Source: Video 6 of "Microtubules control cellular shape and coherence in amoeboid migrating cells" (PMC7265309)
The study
The authors film mouse dendritic cells, differentiated in culture and matured, moving through environments of different geometry (collagen gels, pillar arrays, branching and straight channels, under agarose), and test the role of microtubules and actomyosin contractility in cell shape and migration.

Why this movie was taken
Straight microchannels are the geometrically simple case, with a single path and no branches. The montage shows three separately acquired bright-field movies side by side, split by red lines: left, NT (non-treated); middle, Noc (nocodazole, which depolymerises microtubules); right, Y/N (nocodazole plus Y27632, an inhibitor of the kinase ROCK, which promotes actomyosin contraction). There is no fluorescent marker. The channels run vertically, with a soluble gradient of the chemokine CCL19; the caption does not say which end is the source. Frames are 20 s apart; the printed clock (min:s) runs from 00:00 to 24:40. Scale bar 10 µm.

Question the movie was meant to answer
How do the movement, direction and shape of cells in a straight channel compare across the three conditions?

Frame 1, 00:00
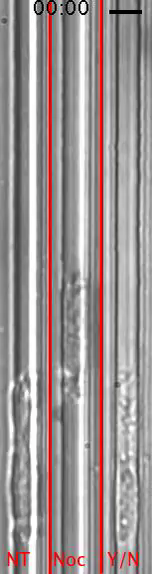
Each lane holds one mature dendritic cell squeezed into a straight channel, where the walls leave it a single axis to move along. A dendritic cell heading for a lymph node senses CCL19 through CCR7 and extends an actin-driven front. Its rear retracts by actomyosin contraction, and under confinement it can push against the walls without strong adhesion. Microtubules are not the motor. In other cells, their loss frees the RhoA activator GEF-H1, which raises ROCK-driven myosin contractility. Nocodazole could therefore disturb the coordination of front and rear, and adding Y27632 tests whether excess contraction is responsible. With no branches, the cell never has to choose between competing protrusions, so this is the mildest test of whether it needs microtubules to stay polarised and in one piece.

At the start, all three cells fill their channel's width and are stretched along it. The untreated and Y/N cells each span roughly 50 µm, while the nocodazole cell is more compact, near 40 µm, with irregular, lumpy ends. That would fit higher contractility, but one cell at one instant cannot establish it. The Y/N cell's interior looks granular, probably from vesicles and organelles. A still frame cannot tell which end leads or whether any cell is moving.

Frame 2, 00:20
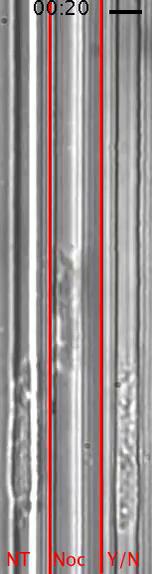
All three cells are crawling toward the same end of their channels, which reveals their polarity: the leading end advances while the trailing end is pulled in. The untreated cell's front gains about 5 µm and its rear slightly more, so it shortens a little, as expected if actomyosin retraction briefly outpaces protrusion. The nocodazole cell appears to move 8–9 µm at both ends and stays compact. About 2 µm of that is a jump of its field, shared by the channel wall and debris, so the cell itself moves 6–7 µm, still the furthest. The Y/N cell gains only about 3 µm and keeps its length.

A cell without intact microtubules can evidently hold one front and one rear here, at least over 20 s. Protrusion by actin and contraction by myosin probably suffice when the walls impose the axis. The slower Y/N advance would fit weaker ROCK-driven contraction, but one interval cannot rank the speeds. The shared direction may reflect CCL19 guidance, though the source is not marked.

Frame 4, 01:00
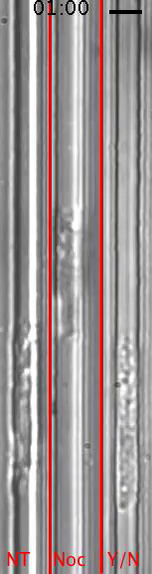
All three cells keep crawling the same way, and their rears keep pace with their fronts. Debris stays fixed in every lane over this interval, so all of this is real migration.

The untreated cell gains about 11 µm at both ends, but unevenly: its rear pulls in most in the first 20 s, then its front advances faster. That suggests retraction and protrusion take turns while cell length holds near 50 µm. The nocodazole cell advances 11–12 µm and stays near 40 µm long, so losing microtubules has neither stalled it nor produced a second front. Contraction that tears a cell apart where protrusions compete may here simply drive it along one path, though that is a guess.

The Y/N cell covers about 6–8 µm, still the slowest, and its two halves behave differently. The rear half, with a bright granule near the tail, slides forward about 3 µm every 20 s, while the coarse texture of the front half stays still against the channel and new material appears ahead of it. The front is therefore built forward on a stationary zone that the rear is drawn toward. This would fit an actin cortex gripping the walls while weak residual contractility hauls the body, but bright-field cannot say whether the texture is organelles or surface folds.

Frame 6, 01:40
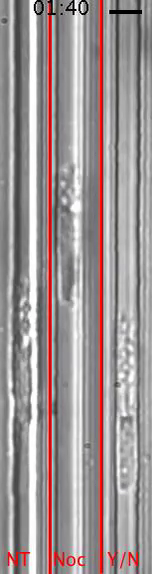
All three cells keep their polarity and crawl on in the same direction, with front and rear only loosely timed to each other in two of them. The untreated cell's front gains about 13 µm and its rear 15–18 µm, depending on whether its faint tail is counted. It shortens by a few µm at most, so protrusion and retraction stay nearly balanced.

The nocodazole cell does the reverse. Its front leaps ahead first, then its blunt rear catches up, leaving it slightly longer, near 44 µm. Protrusion and retraction are thus still coupled, with a delay, without intact microtubules. The two cells now differ in length by only about 5 µm, which weakens compactness as a sign of excess contraction.

The Y/N cell moves only 6–7 µm at both ends. Its coarse granules fill the front half and still hold their place against the channel, ending at a sharpening boundary with a smoother rear that slides toward them. That rear may hold the nucleus, but bright-field cannot identify it.

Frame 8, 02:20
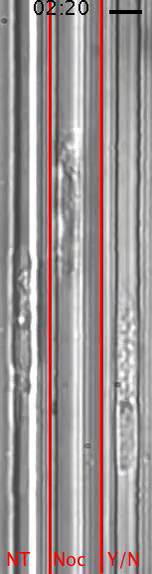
All three cells keep a single front and rear and move on in the same direction, so polarity is holding without microtubules in both drugged cells. The untreated cell's front and rear advance at similar rates, about 9 µm each, and it keeps its length. The nocodazole cell's front gains about 11 µm and its rear about 9 µm. Most of its slight lengthening comes in the last 20 s, again suggesting that retraction lags protrusion without uncoupling. The bright rim that has come and gone along one side of its rear half since the first minute now runs along more of its body; this may be local detachment from the wall or a bulge, but bright-field cannot tell.

The Y/N cell's front advances mainly in the first 20 s, then pauses while its rear keeps moving in, for a net 5–6 µm at each end. Retraction therefore continues despite ROCK inhibition, probably through residual myosin activity. The cell keeps a granular front and a smooth rear, but its granules do not travel: they stay fixed against the channel as the smooth rear closes on them and fresh texture forms ahead. A similar division is now clear in the untreated cell, so the layout is not peculiar to Y/N treatment.

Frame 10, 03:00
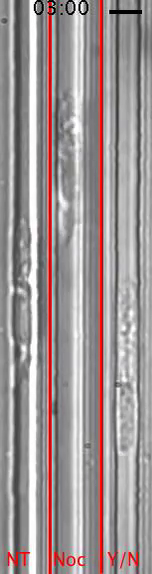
All three cells keep one front and one rear and continue in the same direction, so neither drugged cell has lost polarity or fragmented. The untreated cell's front gains about 9 µm, mostly in the first 20 s, and its rear follows by a similar amount, drawing in a faint, tapering tail. Its smooth central region moves forward with it and is now bracketed by bright material; this may be the nucleus with organelles packed around it.

The nocodazole cell's front advances steadily, about 11 µm in all. Its rear pulls in about 8 µm in the first 20 s but only about 2 µm in the next. Retraction therefore comes in bursts rather than always lagging protrusion. Its rear now narrows away from one wall, which favours local detachment over a bulge as the source of the bright rim.

The Y/N cell's front gains about 4 µm and its rear 6 µm, so it shortens slightly. It remains slowest, but its rear is not left behind, so ROCK inhibition has not abolished retraction.

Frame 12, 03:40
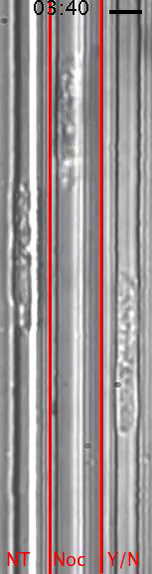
The rear of the nocodazole cell catches up over this interval. It retracts about 9 µm and then 6–7 µm while the front advances steadily by about 11 µm, bringing the cell from roughly 47 back to 42 µm. Its earlier stretching was therefore reversible, and front and rear remain coupled without microtubules. The bright rim along its side vanishes as the rear pulls in, and bright material gathers near the tail. This fits a partly detached, narrow rear being drawn back into the body, probably by actomyosin contraction.

The untreated cell advances about 11 µm at both ends in two similar steps and stays near 46 µm long, so here its protrusion and retraction are evenly matched.

The Y/N cell's front gains about 3 µm and then stalls, while its rear moves in 5–6 µm. Its smooth rear compartment keeps its length, so the shortening falls on the granular front half. Its slow pace may therefore reflect intermittent protrusion as well as weaker contraction.

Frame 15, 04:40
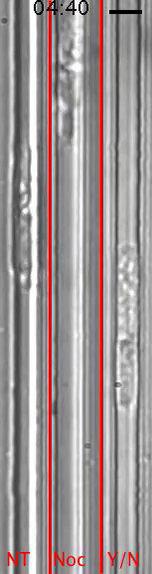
All three cells crawl on in the same direction with a single front and rear. In the untreated cell, a smooth, granule-poor front lengthens ahead of the granular body, most clearly between 04:00 and 04:20. The bright granule behind it moves about 5 µm in the first 20 s and 3 µm in each of the next two, and the rear gains about 13 µm overall. Actin-driven protrusion probably extends this front in spurts while the organelle-filled body follows at its own pace.

The nocodazole cell's front leaves the field, so its full length can no longer be measured. Its rear still advances about 13 µm, narrowing away from one wall before being drawn in, so retraction continues without microtubules.

The Y/N cell's front ends its stall with a burst of about 5 µm, then slows sharply, while the rear moves in steadily, about 8 µm in all. The cell regains its 50 µm length, and its smooth rear compartment barely changes size. Its front texture remains fixed against the channel, so each burst adds new front rather than carrying the granules forward. This supports intermittent protrusion rather than failed retraction as the pacing step in this cell.

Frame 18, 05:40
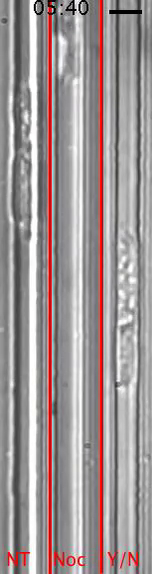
All three cells keep one front and one rear, and protrusion still comes ahead of the organelle-filled body. The untreated cell's front gains about 19 µm. Its rear follows by about 15–16 µm, in steps that grow from about 3 to 8 µm, so the cell lengthens to near 49 µm before retraction catches up. Granules now fill the front that was smooth earlier. Its smooth, wider rear compartment moves forward intact, which would suit a bulky nucleus carried behind the organelles.

The nocodazole cell's visible rear advances about 17 µm in nearly even steps and changes from narrow and off-centre to blunt and channel-wide. Retraction without microtubules can thus be steady as well as bursty.

The Y/N cell's front stalls, bursts forward 5–6 µm as a pale protrusion, then stalls again as coarse texture forms within it. The older texture behind has not moved, so it is not simply granules flowing into the new front; the protrusion probably takes hold of the walls and roughens in place. The rear gains 5–6 µm, drawing nearly level with a fixed particle. This repeats the earlier pattern of intermittent protrusion with continuing retraction, probably by residual myosin activity.

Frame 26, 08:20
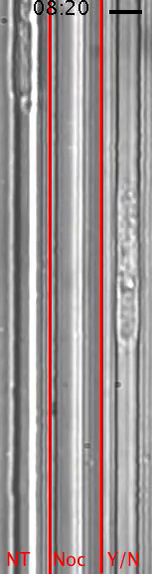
The untreated cell speeds up while staying in one piece. Its rear advances about 39 µm, in steps that grow from roughly 4 to 6 µm per 20 s, and its front leaves the field by about 07:20. Around 06:40 it narrows to a waist just ahead of the bulky rear compartment, then fills out again as that compartment moves on. This is probably local cortical constriction or detachment from the wall. A small tail knob follows throughout, as expected of a contracting uropod.

The nocodazole cell's rear gains about 17 µm in a minute and is gone by 07:00. It was therefore still moving forward without microtubules when last seen, at a pace similar to the untreated cell's.

The Y/N cell advances only about 14 µm at both ends over the whole interval, roughly a third of the untreated distance. Its front still surges and pauses, yet its length stays near 50 µm. The texture of its front half, still until about 06:20, begins to creep rearward by up to 0.5 µm per 20 s, so the front may be starting to slip on the walls. In other mature dendritic cells, blocking ROCK or myosin slows movement through collagen, and myosin supports fast movement in narrow channels (PMC6474329), so weak contraction is a plausible cause of the slow pace. With one cell per condition, individual variation remains possible.

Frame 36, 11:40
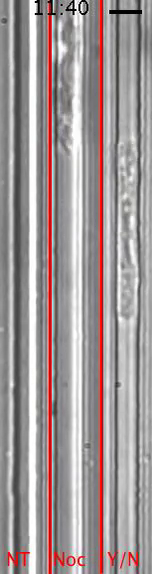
A cell in the nocodazole channel now crawls opposite to the earlier direction. Its tip enters from about 09:00 at the end where the nocodazole cell left, then advances at about 5 µm per 20 s on average, bringing over 40 µm of lumpy, granular body into view. If this is the same cell, it reversed out of view, swapping front for rear; without microtubules, excess contractility may destabilise the polarity axis. A different cell entering is equally compatible with the frames. Either way, crawling itself persists, but direction is no longer shared.

The untreated cell keeps its direction and is gone by 10:20, its rear moving 6–7 µm per 20 s.

The Y/N cell's front stalls and then slips. From about 09:20 to 11:00 its coarse texture slides rearward at 0.7–1.3 µm per 20 s and its leading edge loses about 4 µm, while the rear slows almost to a stop, shortening the cell to about 45 µm. The front's cortex is probably flowing back because its hold on the walls has weakened. Between 11:00 and 11:20 a new protrusion bursts forward about 14 µm and is coarse-textured almost at once. The cell reaches nearly 58 µm. Front extension still sets the pace, with slow residual retraction following.

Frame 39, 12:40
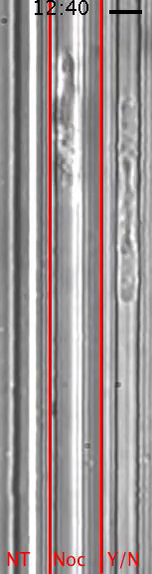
The Y/N cell stretches because protrusion outruns retraction, then starts to recover. Its front advances about 5 µm, then 8 µm, and stalls for the last 20 s. Its rear meanwhile moves in only 1–2 µm per step before quickening slightly, so the cell grows from about 56 to 66 µm and ends near 63 µm. The smooth rear compartment keeps its size while the granular middle narrows away from the walls, so the body ahead of it absorbs the stretch. Weak ROCK-driven contraction probably lets the rear lag, yet the cell keeps one axis.

The cell in the nocodazole channel keeps crawling the opposite way. Its tip advances about 10 µm, fastest at first, and its whole body comes into view with the rear following. Front and rear are therefore coupled in this direction too. It measures about 42 µm. This resembles the cell that left, but cannot prove identity. The untreated channel stays empty.

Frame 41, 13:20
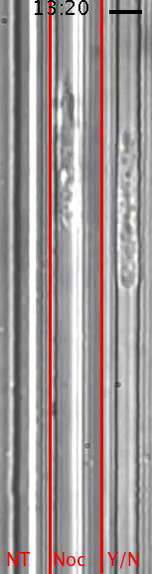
The Y/N cell's front collapses: its leading end withdraws about 7 µm in 20 s, then 3–4 µm, much faster than its slow rearward slip before the last burst. The rear still moves in 4–5 µm at a steady pace. Both ends therefore converge, shortening the cell from about 63 to 48 µm. The granular middle fills back toward the walls, and granules spread into the smooth rear compartment, blurring its boundary. An overstretched protrusion has probably lost actin support or its hold on the walls and recoiled, helped by cortical tension or residual contractility. This could also be the start of a polarity switch, but the rear has not begun to protrude.

The cell in the nocodazole channel keeps crawling in its new direction. Its front gains about 12 µm, faster in the second 20 s, and its rear about 9 µm, so front and rear stay coupled. The untreated channel remains empty.

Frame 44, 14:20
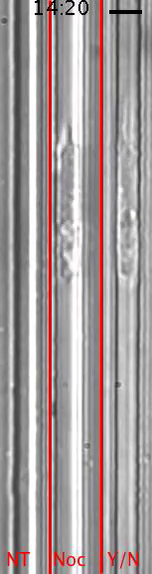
The Y/N cell rebuilds its front in the original direction, which argues against the polarity switch I raised. Its granular leading region first slips back about 3 µm more, while the rear creeps in only 1–2 µm and then nearly stops. A thin, pale protrusion then appears ahead of the granules, faint at 14:00 and reaching about 10 µm past them by 14:20, bringing the cell back to roughly 57 µm. Actin has probably reassembled at the old front, so the front's collapse did not erase the polarity axis. The rear's pause again shows loose coupling between the ends, as weak ROCK-driven contraction would predict.

The cell in the nocodazole channel keeps its new direction and speeds up. Its front gains about 15 µm and its rear about 13 µm, with roughly half of each in the last 20 s. Its tapering rear is drawn in as granules fill the front, so retraction still matches protrusion without microtubules. The untreated channel shows no clear cell.

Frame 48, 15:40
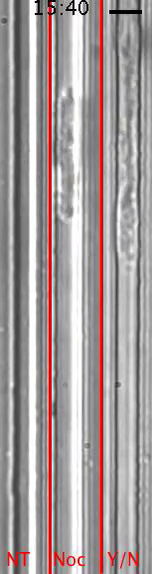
The cell in the nocodazole channel swaps front for rear in plain view, returning to the direction the original cell took. Its blunt former front becomes the rear and withdraws about 19 µm. The former tail lengthens by 4–5 µm, pauses, then advances again and fills out from an off-wall taper to a broad front, about 11 µm in all. The cell shortens from about 49 to 41 µm without fragmenting. This makes an earlier reversal out of view more plausible, though it cannot prove identity. Without microtubules, high RhoA–ROCK contractility probably lets myosin dominance switch ends; in T cells, nocodazole raises RhoA activity and costs persistence (PMC2808253). A local guidance cue or obstacle could also contribute.

The Y/N cell keeps its axis and surges, but for a moment it extends at both ends. Its granule-filled front advances at least 23 µm, reaching the edge of the field. By 14:40 a thin extension has also pushed about 10 µm backward from a rear that was blunt 20 s earlier; it then shortens, mainly in the last 20 s. The cell stretches to at least 75 µm, its middle narrowing from the walls before refilling. Weakened contraction probably lets the rear protrude as well as lag, yet only the original front lasts. The untreated channel remains empty.

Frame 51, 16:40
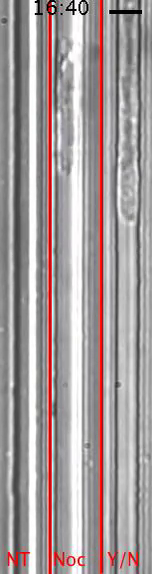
The cell in the nocodazole channel has consolidated its reversed polarity: the former tail now works as a stable front and the former front as a rear. Its front gains about 15 µm and its rear about 14 µm, both fastest in the middle 20 s, so it stays near 41–42 µm long. The rear narrows away from one wall as it is drawn in. Without microtubules, this cell can evidently switch its axis and then couple its two ends tightly again, probably once myosin activity settles at the new rear.

The Y/N cell's front is out of view, but its rear now advances about 14 µm in a minute, matching the nocodazole cell. The small tail is absorbed, leaving a rounded, channel-wide end, and the rear compartment shortens slightly. Retraction is therefore not always slow under ROCK inhibition, as I had implied. Stored tension from the earlier stretch, residual myosin activity or pull from the unseen front could drive this catch-up.

The untreated channel remains empty.

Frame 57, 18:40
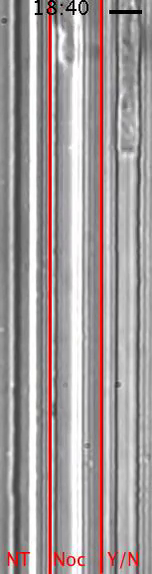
The nocodazole cell keeps the direction it adopted after its reversal and speeds up. Its front leaves the field by 17:00, but its rear advances about 33 µm in two minutes, slowing to about 3 µm at 17:20 and then quickening to 6–8 µm per 20 s before easing. The rear is tapered at first, blunt around 17:40, then edged by a bright rim along one wall again, so local detachment probably recurs as it is drawn in. Without microtubules, retraction can evidently be sustained, with no sign of another switch before the cell leaves view.

The Y/N cell's rear advances about 20 µm, mostly in even steps of 3–4 µm. From 17:40, a dark granule about 15 µm ahead of the rear moves along with it, so the body is being carried forward rather than merely shortening. The steadiness weakens release of stored tension as the sole explanation for the catch-up; residual myosin activity or pull from the unseen front probably sustains it.

The untreated channel holds no cell, but small particles drift along it the way its cell went, at roughly 5–7 µm/min. A weak flow may therefore run through that channel. The cell moved at about 15 µm/min, so such a flow alone would not explain its migration.

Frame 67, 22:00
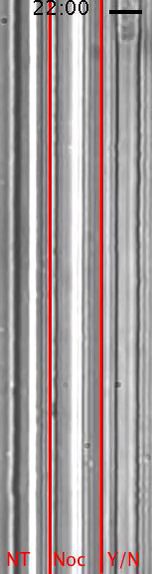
The Y/N cell settles into sustained crawling. Its rear advances about 35 µm in 200 s, in nearly even steps of 3–4 µm per 20 s, and stays blunt with no trailing tail. Only about 12 µm of the cell remains in view by 22:00. The rear has now moved close to 70 µm since the cell's great stretch, more than shortening of that body could supply, so the unseen front must have advanced too. Stored tension therefore cannot explain this phase. Residual myosin activity or actin-driven flow, balanced with renewed protrusion, probably does. This is slightly faster than the rear's pace in the first four minutes, about 3 µm per 20 s, and nearly twice its pace from 05:40 to 08:20. ROCK inhibition thus does not fix a single speed, though the untreated cell's rear moved faster, at 4–7 µm per step.

The nocodazole cell's rear gains another 11 µm or so by 19:20 and is gone by 19:40. It keeps its re-established direction until it leaves view, so without microtubules its polarity stayed stable after the reversal for as long as it could be seen. The untreated channel still holds no cell.

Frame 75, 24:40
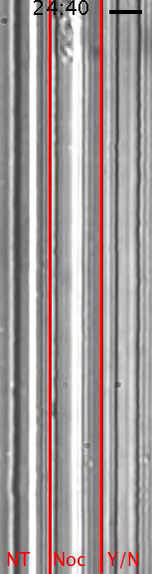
A cell is again crawling backward in the nocodazole channel, from the end where the last one left. It is absent at 23:40, shows about 11 µm of its body by 24:20, and reaches about 19 µm by 24:40. That advance of about 8 µm in 20 s is among the fastest here. If it is the same cell, it has reversed again out of view. A different cell remains possible, but the reversal seen directly makes repeated switching plausible. Without microtubules, contractility may be poorly held at one end, letting the axis flip while locomotion persists.

The Y/N cell's rear advances more slowly, about 2–3 µm per 20 s, and leaves by 23:40 in its original direction. Its stable axis would fit excess contraction driving the reversals, but single cells cannot establish that. The untreated channel holds no cell.

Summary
A dendritic cell in a straight channel advances by coupling an actin-driven front to a rear that contracts, probably through myosin. The walls supply the axis. The untreated cell kept one front and one rear at about 15 µm/min, varied only modestly in length, and was gone by 10:20.

The nocodazole cell started just as fast and left by 07:00. From 09:00 a cell entered from that end, moving the opposite way. Between 14:20 and 15:40 it swapped front for rear in view, then left by 19:40. Another entry followed after 23:40. These may all be one cell, but its identity is lost out of view.

The Y/N cell never reversed its axis while visible. Early on it crept at 6–9 µm/min, its rear sliding toward a coarse front that stayed still against the channel. That front slipped backward from about 09:20 to 11:00, burst forward, collapsed by 13:20 and was rebuilt at the same end by 14:20. By 15:40 the cell had stretched to at least 75 µm, after briefly extending at both ends. Steadier crawling followed until it left by 23:40.

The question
The movie answers this partly. All three cells crawl as single, undivided bodies, so intact microtubules are not required for locomotion here. In the study's branching-channel movie, by contrast, pieces break away under both drug treatments. Early speed is similar in untreated and nocodazole cells and a little over half that in Y/N (00:00–03:00). Direction differs most: the untreated and Y/N cells persist, whereas the nocodazole channel shows one direct reversal (14:20–15:40) and opposite-direction entries at 09:00 and 24:00. One nocodazole cell in the branching channels also crawls opposite to the others. Shape also differs: about 45–50 µm untreated, compact at 40–49 µm with nocodazole, and long and variable with Y/N. Persistence in Y/N fits excess ROCK contractility destabilising polarity. In T cells, Y27632 restores persistence after nocodazole (PMC2808253); that study also saw it protect microtubules from a low nocodazole dose in endothelial cells, an alternative route to rescue. There is one clear cell per condition at most, observation times are unequal, and there is no Y27632-only control or contractility readout. Small particles drifting along the empty untreated channel also hint at a weak flow there.

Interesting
1. In the Y/N cell, the front's coarse texture stays fixed against the channel for minutes, then slides rearward as the front stalls (09:20–11:00); untreated front features pause less clearly and more briefly. The front may advance while its actin cortex grips the walls and fail when the grip slips. The motion is clear; the grip is a guess. Actin and integrin reporters, and walls of different stickiness, would test it. The collapse and regrowth at the same end (12:40–14:20) further suggest that the polarity axis can outlast its protrusion.

2. During the nocodazole reversal, the old tail begins to lengthen, pauses, and fills out as the old front withdraws. Myosin may relocate before the new front stabilises. The swap is certain, its molecular order unknown. Live RhoA and myosin reporters, and GEF-H1-deficient cells, could resolve it.

3. In the untreated and Y/N cells, granules lie ahead of a smooth rear compartment. If this is the nucleus, it trails the organelles and does not need intact microtubules to stay there. Elsewhere, dendritic cells carry the nucleus behind centrosome and organelles in tight spaces, but often in front in unconstricted channels (PMC12307229). The layout is fairly clear, its identity uncertain. Nuclear, lysosomal and centrosome labels would settle it.

